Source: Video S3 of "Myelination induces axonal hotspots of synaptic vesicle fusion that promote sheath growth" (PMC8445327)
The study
The authors image single neurons in the spinal cord of living zebrafish larvae, paralysed and mounted in agarose, to ask when and where synaptic vesicles fuse along axons and how this relates to myelination.

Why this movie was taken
It is part of the basic description of the reporter's signals. Three wild-type larvae are shown side by side, each with an individual reticulospinal axon expressing SypHy (synaptophysin fused to four pHluorins), quenched inside acidic vesicles and fluorescent when pH is neutralised on exocytosis. Some reporter on the surface membrane gives a constant glow outlining the cell. These neurons have a large main axon shaft and thinner collateral branches. Top row: raw fluorescence (F); bottom row: the same fields as ΔF/F, relative change in fluorescence. Myelin is not labelled. The printed legend gives white arrowheads for static and yellow for dynamic SypHy events. Confocal imaging in the study was about 1 Hz, generally at 4–5 days post-fertilisation; exact age here is not stated. Clock in min:sec; it reads 00:00 in both the first and last usable frames, so footage may restart or repeat with arrowheads. Scale bar 5 µm.

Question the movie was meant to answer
Where do SypHy signals appear in these neurons, and what does each do over time after appearing?

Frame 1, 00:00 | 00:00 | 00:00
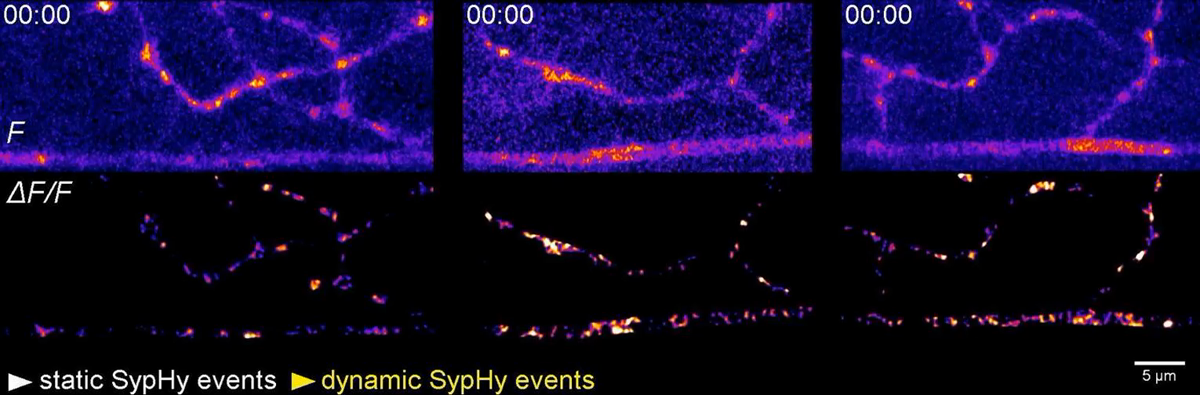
Each larva contributes one reticulospinal neuron, a hindbrain cell whose thick main axon runs through the spinal cord and gives off thin collaterals toward target neurons. At a conventional presynaptic site, calcium entry drives vesicles to fuse and release transmitter; their membrane proteins are then retrieved and the new vesicles re-acidified. SypHy follows that cycle: it is dark in acidic vesicles, brightens when fusion exposes it to neutral pH, and fades as it is re-quenched or diffuses away. The movie asks whether fusion is confined to collateral synapses or also occurs along the shaft, which in these neurons can become myelinated, and whether exposed reporter stays put or moves.

At the start, surface reporter outlines shafts and collaterals in all three neurons. The collaterals carry beads of stronger signal, probably presynaptic varicosities, while the shafts of the middle and right neurons each hold a brighter stretch several micrometres long, the right one near where a collateral joins. ΔF/F is raised at many of these places, including the middle neuron's shaft and collateral, so both compartments may already hold recently exposed SypHy. One frame cannot separate new fusion from lingering surface protein, and the fine speckle along the shafts may be partly noise. Onset, decay and movement must come from later frames.

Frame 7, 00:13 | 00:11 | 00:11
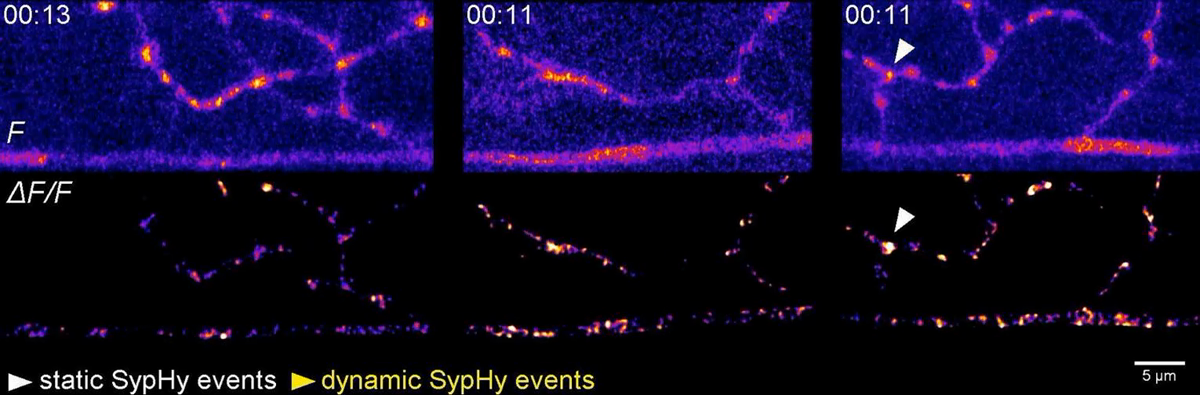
The right neuron has probably just released vesicles at a fork in one of its collaterals. The fork was only modestly bright for the first 7 s. A compact SypHy spot brightens there at 00:09 and is stronger in ΔF/F by 00:11, still in place, matching its static label. No bright packet travels in from a neighbouring bead, and those beads do not brighten in step, so local fusion exposing SypHy to neutral pH fits better than arrival of fluorescent membrane or a focus shift. The continued rise over about 2 s could mean further fusions outpacing retrieval, but single-vesicle steps are not resolved. Two seconds is too short to show decay.

The left neuron also exposes SypHy, on its main shaft and without a label. A compact spot is bright in F and ΔF/F by 00:02 and holds its place to 00:13. Whether vesicles fused there, or exposed membrane arrived from a signal lying 2–3 µm away at 00:00, is unresolved. The long bright stretches on the middle and right shafts largely persist, so they show standing exposed reporter rather than dated fusion; extra brightness on the middle shaft at 00:11 could be flicker.

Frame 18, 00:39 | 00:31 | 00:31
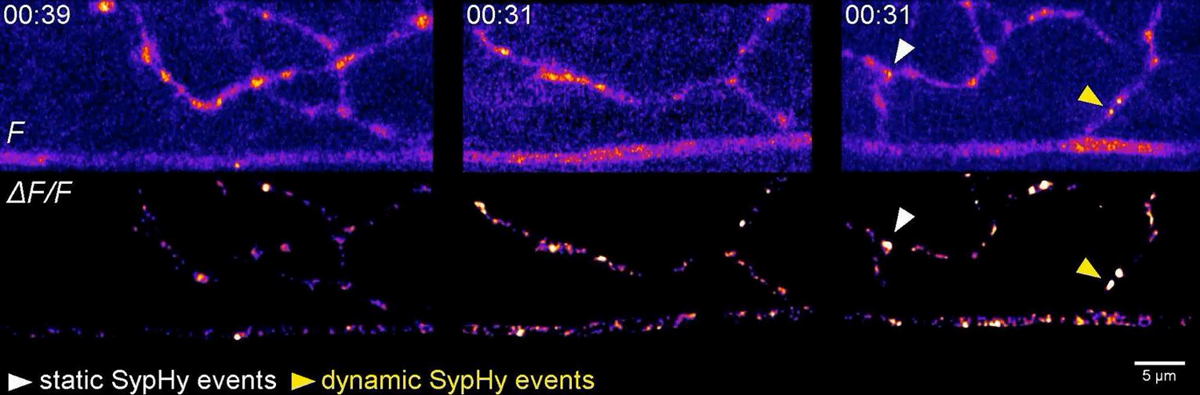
The right neuron now appears to expose SypHy at a second collateral site, just before the branch meets the shaft. A compact spot appears at 00:27 beside an existing bead, where only a faint trail lay before, and is stronger at 00:31. Its abrupt onset suggests fusion, though a brightening carrier from the bead is possible. It is labelled dynamic, but has barely moved yet; the bead itself has crept about 1 µm shaftward since 00:11 while the shaft stayed put, so reporter-bearing membrane, perhaps retrieved but not re-acidified, may be moving.

The fork spot, by contrast, remains in place after about 20 s, so its SypHy probably stays confined at the site, unquenched or replenished by further fusion. It dims and recovers meanwhile, so the 2 s rise I noted earlier may be flicker.

The left shaft's unmarked spot steps about 1.5 µm along the shaft between 00:13 and 00:16, then holds its new position to 00:39. Exposed shaft membrane can apparently shift and settle again, although a second fusion close by would look similar. The middle neuron shows no clear new event.

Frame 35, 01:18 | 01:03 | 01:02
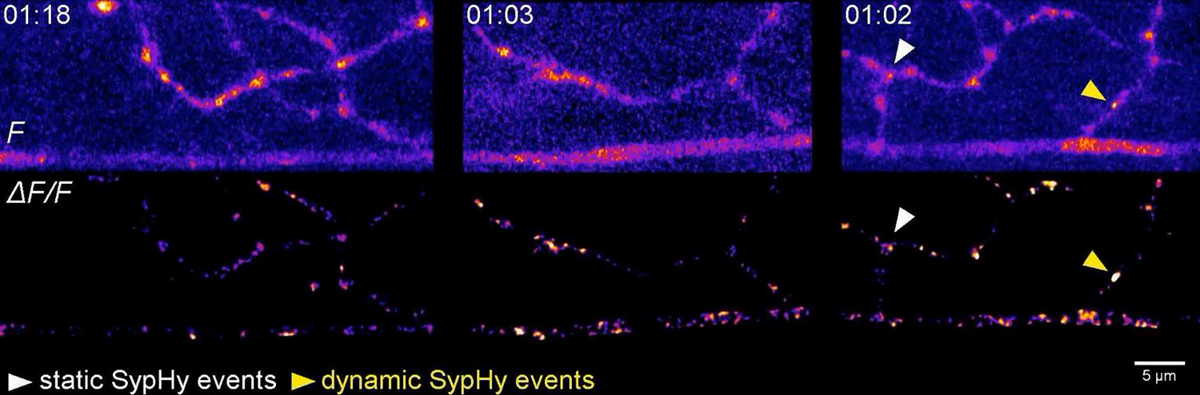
The right neuron's collateral now shows two fates for exposed SypHy. At the fork, the static signal fades without leaving its site: apart from a brief dip near 00:42 it stays strong to about 00:53, then fluctuates at a lower level. Endocytosis with re-acidification, or dispersal into surrounding membrane, would fit, though general dimming may contribute. Near the shaft, the older bead dims abruptly by 00:37, while the labelled spot beside it stays compact and drifts about 1 µm away from the shaft by 01:02. The bead had been creeping the opposite way, so sample drift cannot explain both; loosely tethered or slowly carried membrane fits.

The middle neuron's shaft probably undergoes an unmarked event: a patch 2–4 µm long lights up at 00:48, away from the older bright stretch, and fades unevenly by 01:03. Abrupt onset favours local fusion, but shaft noise makes this tentative. A stationary signal on its collateral, above a fork, dims from about 00:58 without moving.

The left shaft's spot stays put until 01:09, then breaks up. By 01:18 a compact spot lies about 4.5 µm away, by transport or by separate fusion.

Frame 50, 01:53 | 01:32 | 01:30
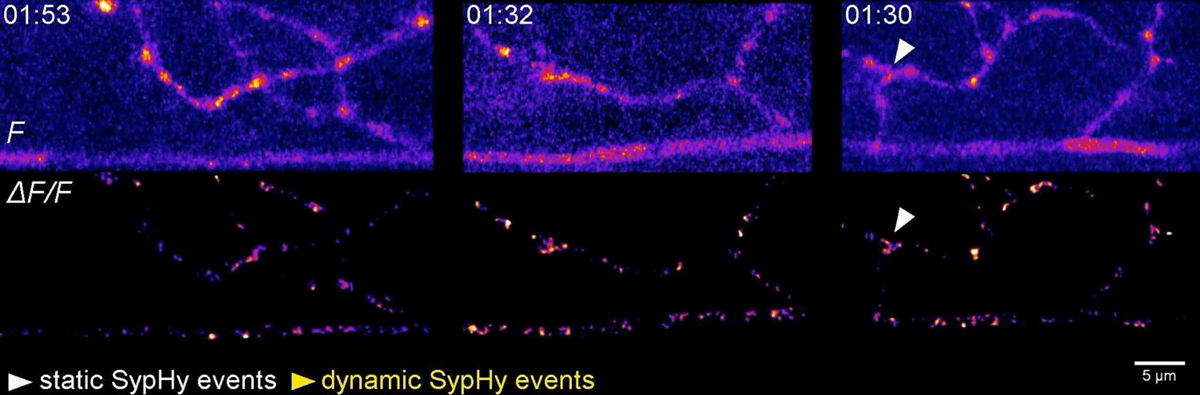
The right neuron now appears to clear its dynamic SypHy signal from the collateral near the shaft. The spot stays compact and moves little until 01:17, about 50 s after it appeared, then weakens sharply by 01:20 and is nearly gone by 01:30. A neighbouring collateral bead stays bright, so bleaching or general dimming is a poor explanation. Re-acidification of retrieved membrane would fit, as would SypHy dispersing along the collateral. Faint signals do lie shaftward of the spot as it fades, but no bright packet is seen reaching the shaft. A drift out of focus remains possible. The fork's static signal stays low and in place.

The middle neuron's collateral signal above its fork recovers at the same place by 01:13, becomes double by 01:26, and its main spot then lies about 1.4 µm nearer the fork. Renewed fusion beside a repeatedly used site, or a short displacement of exposed membrane, would fit.

The left shaft keeps a compact, unmarked spot that moves back and forth over about 2 µm from 01:18 to 01:53, joined by a second about 3 µm away from 01:46. Tethered, mobile membrane fits better than noise because both show in F as well as ΔF/F.

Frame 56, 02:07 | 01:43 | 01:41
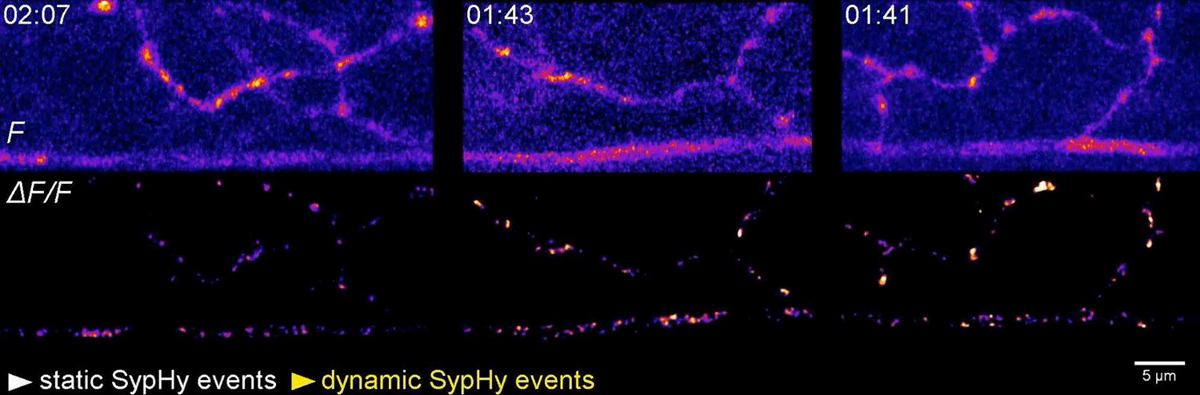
The right neuron probably exposes SypHy at a new collateral site, on the branch between its fork and the shaft. Only a faint trail lay there until 01:37; a compact spot emerges at 01:39 and is strong in both F and ΔF/F by 01:41. No bright packet leaves the fork beforehand, so local fusion is the simpler reading, although a quenched carrier brightening as it passes could look the same. Whether the spot stays or moves cannot yet be judged. The fork itself stays in place with low, fluctuating signal, and its static label ends after 01:33, so that event has apparently run its course.

The middle shaft probably carries a mobile, unmarked signal. Raised ΔF/F shifts about 8 µm between 01:34 and 01:43, away from the nearby collateral junction, at roughly 1 µm/s. It is faint in F, so this is tentative, but ordered progress suits transported membrane better than flicker. Its collateral may release at a bead just before the shaft, which strengthens at 01:43. Above its fork, a compact spot flickers but holds position for most of the interval, supporting a site that retains or repeatedly re-exposes SypHy. The left neuron shows no lasting new event.

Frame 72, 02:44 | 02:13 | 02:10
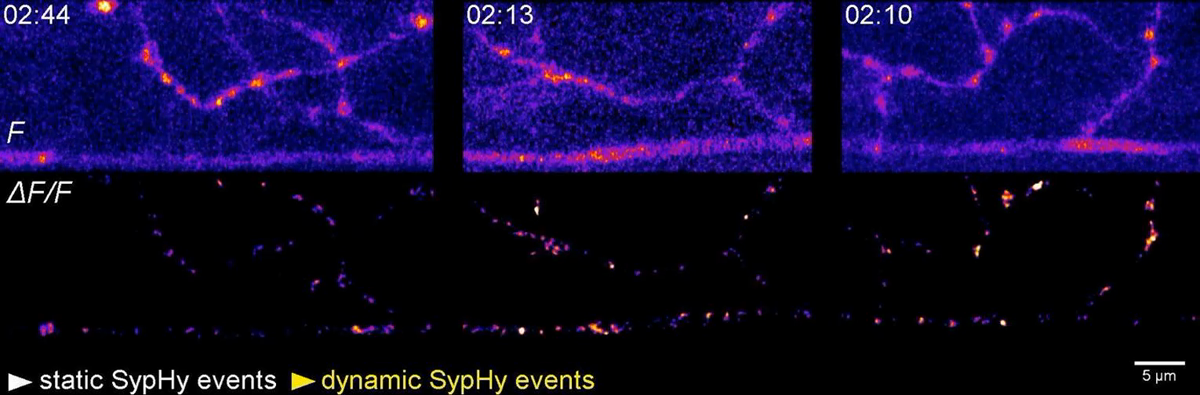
The right neuron keeps SypHy exposed for about 25 s at its new collateral site between fork and shaft. The spot dims by 01:48 but brightens again in place at 01:52–01:59 and at 02:05, and is low from 02:08. No bright packet is seen leaving, so further fusions offsetting retrieval, followed by re-acidification or dispersal, fit well; small focus changes could add to the flicker.

The middle neuron shows comparable persistence. On a faint side branch, a compact ΔF/F signal appears by 01:49 and is still in place at 02:13, consistent with fusion and confined or replenished SypHy. The spot above its fork flickers until about 02:04, then weakens; the bead near the shaft has mostly faded by 01:49.

On its shaft, the signal that had been moving spreads over 2–3 µm and becomes indistinct after about 01:50. Elsewhere, shaft signal gathers into a patch about 3 µm long by 02:07 that holds to 02:13. This may be shaft fusion, though the surrounding stretch was already bright and noisy. The left shaft shows only a weak recurring spot from about 02:30, tentative with little rise in F.

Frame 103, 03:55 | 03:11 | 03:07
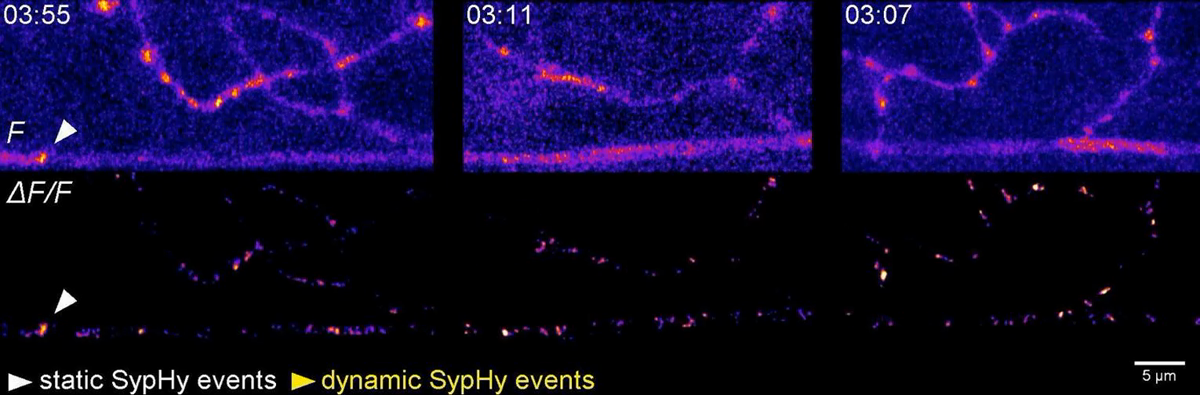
The left neuron now exposes SypHy on its main shaft both in place and in motion. A shaft site already carrying modest SypHy strengthens in F and ΔF/F at 03:39, when it gains a static label, and is still bright and in place at 03:55. Fusion adding exposed reporter to a confined patch fits best. Elsewhere on the shaft, an unmarked signal runs about 15 µm toward that site between 02:44 and 02:57, near 1 µm/s, brightens into a compact spot until 03:00, then breaks up; motor-driven membrane would explain this. Its collateral also holds raised ΔF/F at one varicosity from 02:55 to about 03:44, as expected of a presynaptic bouton.

The middle shaft moves a compact signal: lit at 02:13, it shifts about 2.5 µm by 02:19, parks until 02:34, then advances nearly 3 µm through successive positions by 02:41. It reappears there until 02:52 and is lost. Stepwise travel of exposed membrane fits better than separate fusions. Its earlier shaft patch and side-branch signal fade.

In the right neuron, the collateral site that cleared earlier brightens again at 02:47 and stays raised to 03:07, suggesting repeated release.

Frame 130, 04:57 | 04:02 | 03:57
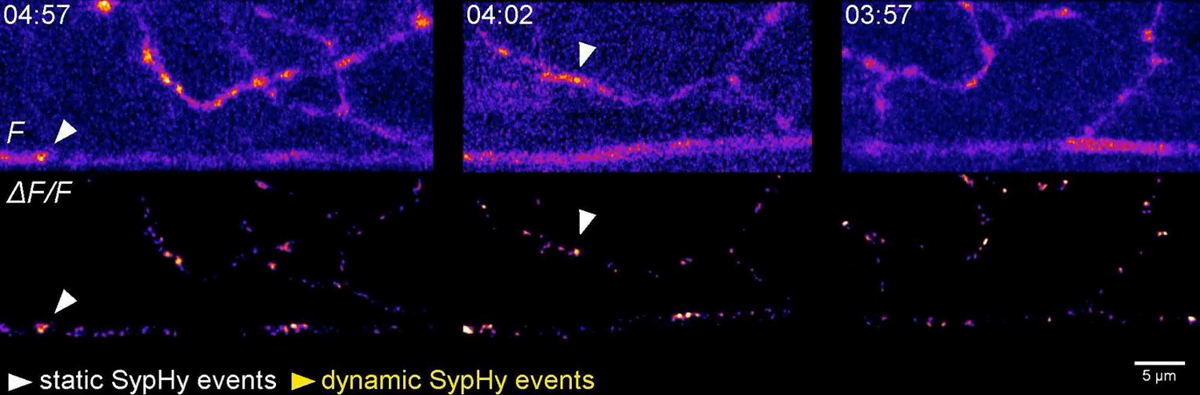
The middle neuron now probably fuses vesicles at one point on its collateral, within a stretch already rich in exposed SypHy. The site is unremarkable at 03:11, but a compact spot stands out in F and ΔF/F by 03:19, when its static label is present. It stays in place through 03:53 and is weaker by 04:02. An onset within 8 s followed by more than 30 s without spreading suggests local exposure, with SypHy held at the site or replenished by further fusion, and perhaps slow retrieval and re-acidification at the end.

The left shaft's static signal also keeps its position for over a minute, so shaft-exposed SypHy can stay as confined as collateral SypHy. It dips in F at about 04:20–04:30, then rises to its brightest level at 04:39–04:50 before easing by 04:57, which hints at further fusion at the same site. Its collateral holds another spot near a branch from 04:27 to 04:46, a possible unmarked event.

The right neuron's descending bead loses its signal by 03:24, so that exposure was brief. Late brightening on the left and middle shafts is too recent to separate from flicker.

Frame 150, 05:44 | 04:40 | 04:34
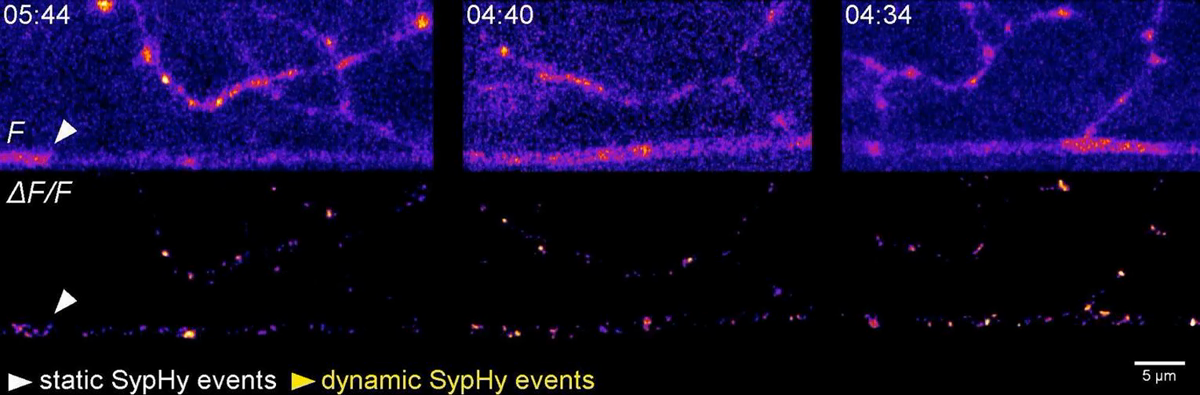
The left neuron's shaft is probably clearing its static SypHy signal. The ΔF/F spot, still strong at 04:57, weakens from about 05:06 and only flickers near baseline after 05:34, though its label remains. It fades where it sat, without a bright packet leaving, after staying raised for more than a minute. Slow retrieval with re-acidification would explain this, as would dispersal into the shaft membrane. Farther along the same shaft, an unmarked compact spot from about 05:11 shuttles over some 2 µm, as tethered or intermittently carried membrane might.

The middle neuron moves exposed SypHy along its shaft and then parks it. The patch seen at 04:02 travels about 5 µm by 04:10, roughly 0.6 µm/s, brightens as it stops, steps back about 2 µm by 04:19 and then holds position to 04:40. Mobile and stationary signals can therefore be phases of one event. This one is unmarked, and fusion at the stopping site could add to its brightness. Its labelled collateral signal has gone by 04:08, beside membrane that stays bright, favouring local clearance.

In the right neuron, a bead at the upper collateral's end repeatedly rises in ΔF/F; new shaft brightening there is one frame old.

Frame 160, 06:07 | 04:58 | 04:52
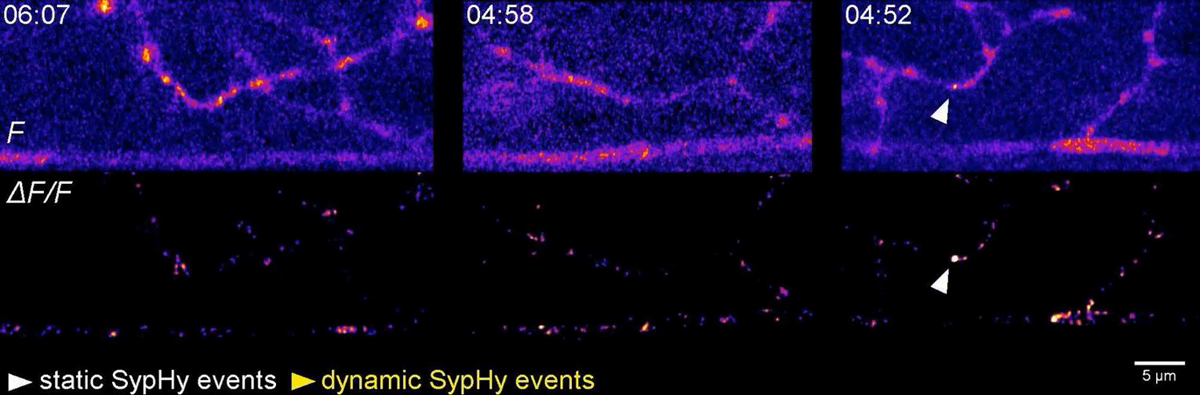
The left neuron probably launches exposed SypHy along its main shaft. The unmarked spot, settled since about 05:41, stays bright in F and ΔF/F through 05:53 and weakens at 05:55. As it goes, a spread signal appears 2–4 µm ahead at 05:57 and reaches about 15 µm ahead by 06:04, away from the fading static site, averaging about 1.6 µm/s; by 06:07 it is slowing. This ordered departure favours a motor-driven carrier of membrane not yet re-acidified over quenching in place, although the moving signal is faint and stretched within single frames, so a separate signal passing by cannot be excluded.

The right neuron has probably just fused vesicles at the bend of its upper collateral. The site is only modestly bright at 04:48, then compact and strong in both signals by 04:52, when it gains a static label. Its persistence cannot yet be judged. SypHy also rises in ΔF/F on the shaft beside the collateral junction, repeatedly from 04:39 and more broadly by 04:52, suggesting an unmarked shaft exposure within membrane already rich in reporter.

The middle shaft's spot fluctuates but persists to 04:58, supporting confined or replenished SypHy.

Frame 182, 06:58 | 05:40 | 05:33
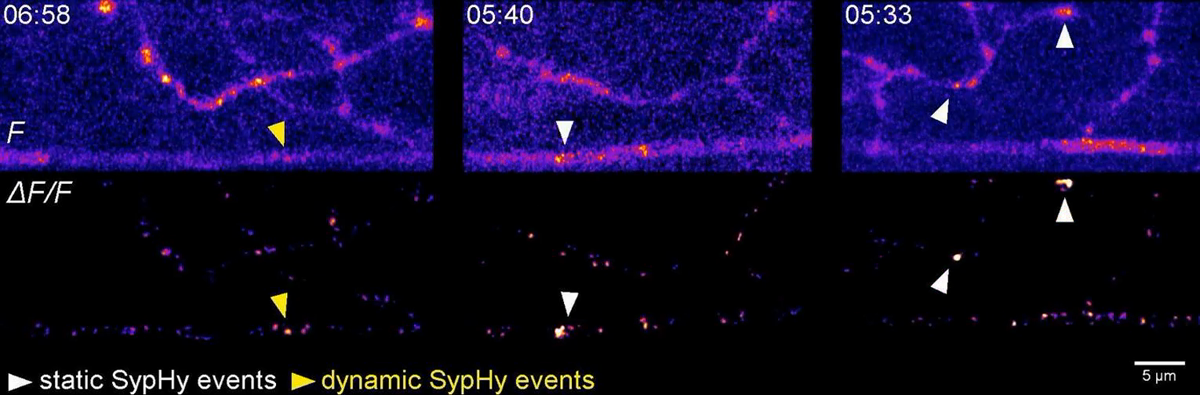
The left neuron probably transports exposed SypHy along its main shaft in both directions. The signal launched earlier gains a dynamic label at 06:09, advances another 3 µm or so by 06:16 and is nearly lost by 06:18. A second labelled signal then appears at 06:20, several micrometres behind, and creeps the opposite way, toward the earlier static site: about 4.5 µm by 06:41, near 0.2 µm/s, after which it stalls, wavers by about 2 µm and is broken into several spots by 06:58. Opposite directions and a clear gap between them indicate two events. Endocytosed but not yet re-acidified membrane on microtubule motors would suit both; the origin of the second is uncertain.

The right neuron instead retains SypHy at its collateral bend for over 40 s. Its upper collateral end gains a static label by 05:12 and strengthens by 05:20, supporting the rises I noted there as repeated release. The shaft signal by the junction stays raised until about 05:25, then weakens.

The middle shaft probably fuses vesicles at a newly labelled site, bright at 05:40 but weak at 05:38; its older shaft spot persists intermittently.

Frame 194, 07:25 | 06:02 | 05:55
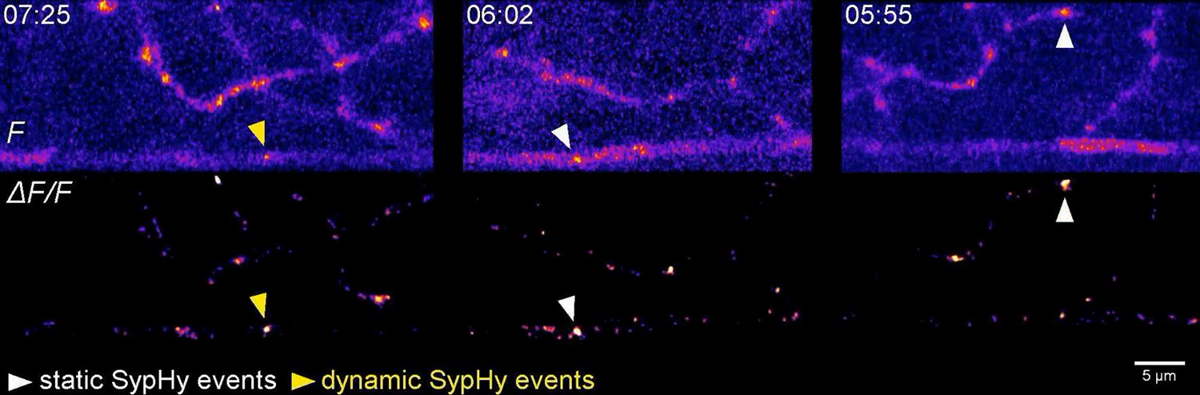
The left neuron probably keeps carrying exposed SypHy along its shaft in short runs between pauses. The several spots seen at 06:58 give way to one compact spot by 07:02, so that break-up was probably flicker rather than lasting fragmentation. It stays nearly still until 07:07, shifts about 2 µm by 07:11, then holds and brightens to 07:25. Stop-and-go movement suits intermittent motor transport of membrane not yet re-acidified, though a second fusion nearby could mimic the step. One of its collaterals probably also exposes SypHy: a bead near the branch end lights up in F and ΔF/F by 07:16 and persists.

The middle shaft's labelled static signal shifts nearly 2 µm in its first 20 s before settling. From about 05:47 a weaker partner separates from it, lying about 3 µm away on the opposite side by 06:00. Exposed membrane may be dividing into a retained and a drifting part, or two neighbouring fusions may overlap.

The right neuron's two collateral sites differ: the upper end stays strongly exposed, while the bend weakens in F and loses its label after 05:51, about a minute after onset. ΔF/F still rises there at 05:55, so clearance is incomplete or release recurs.

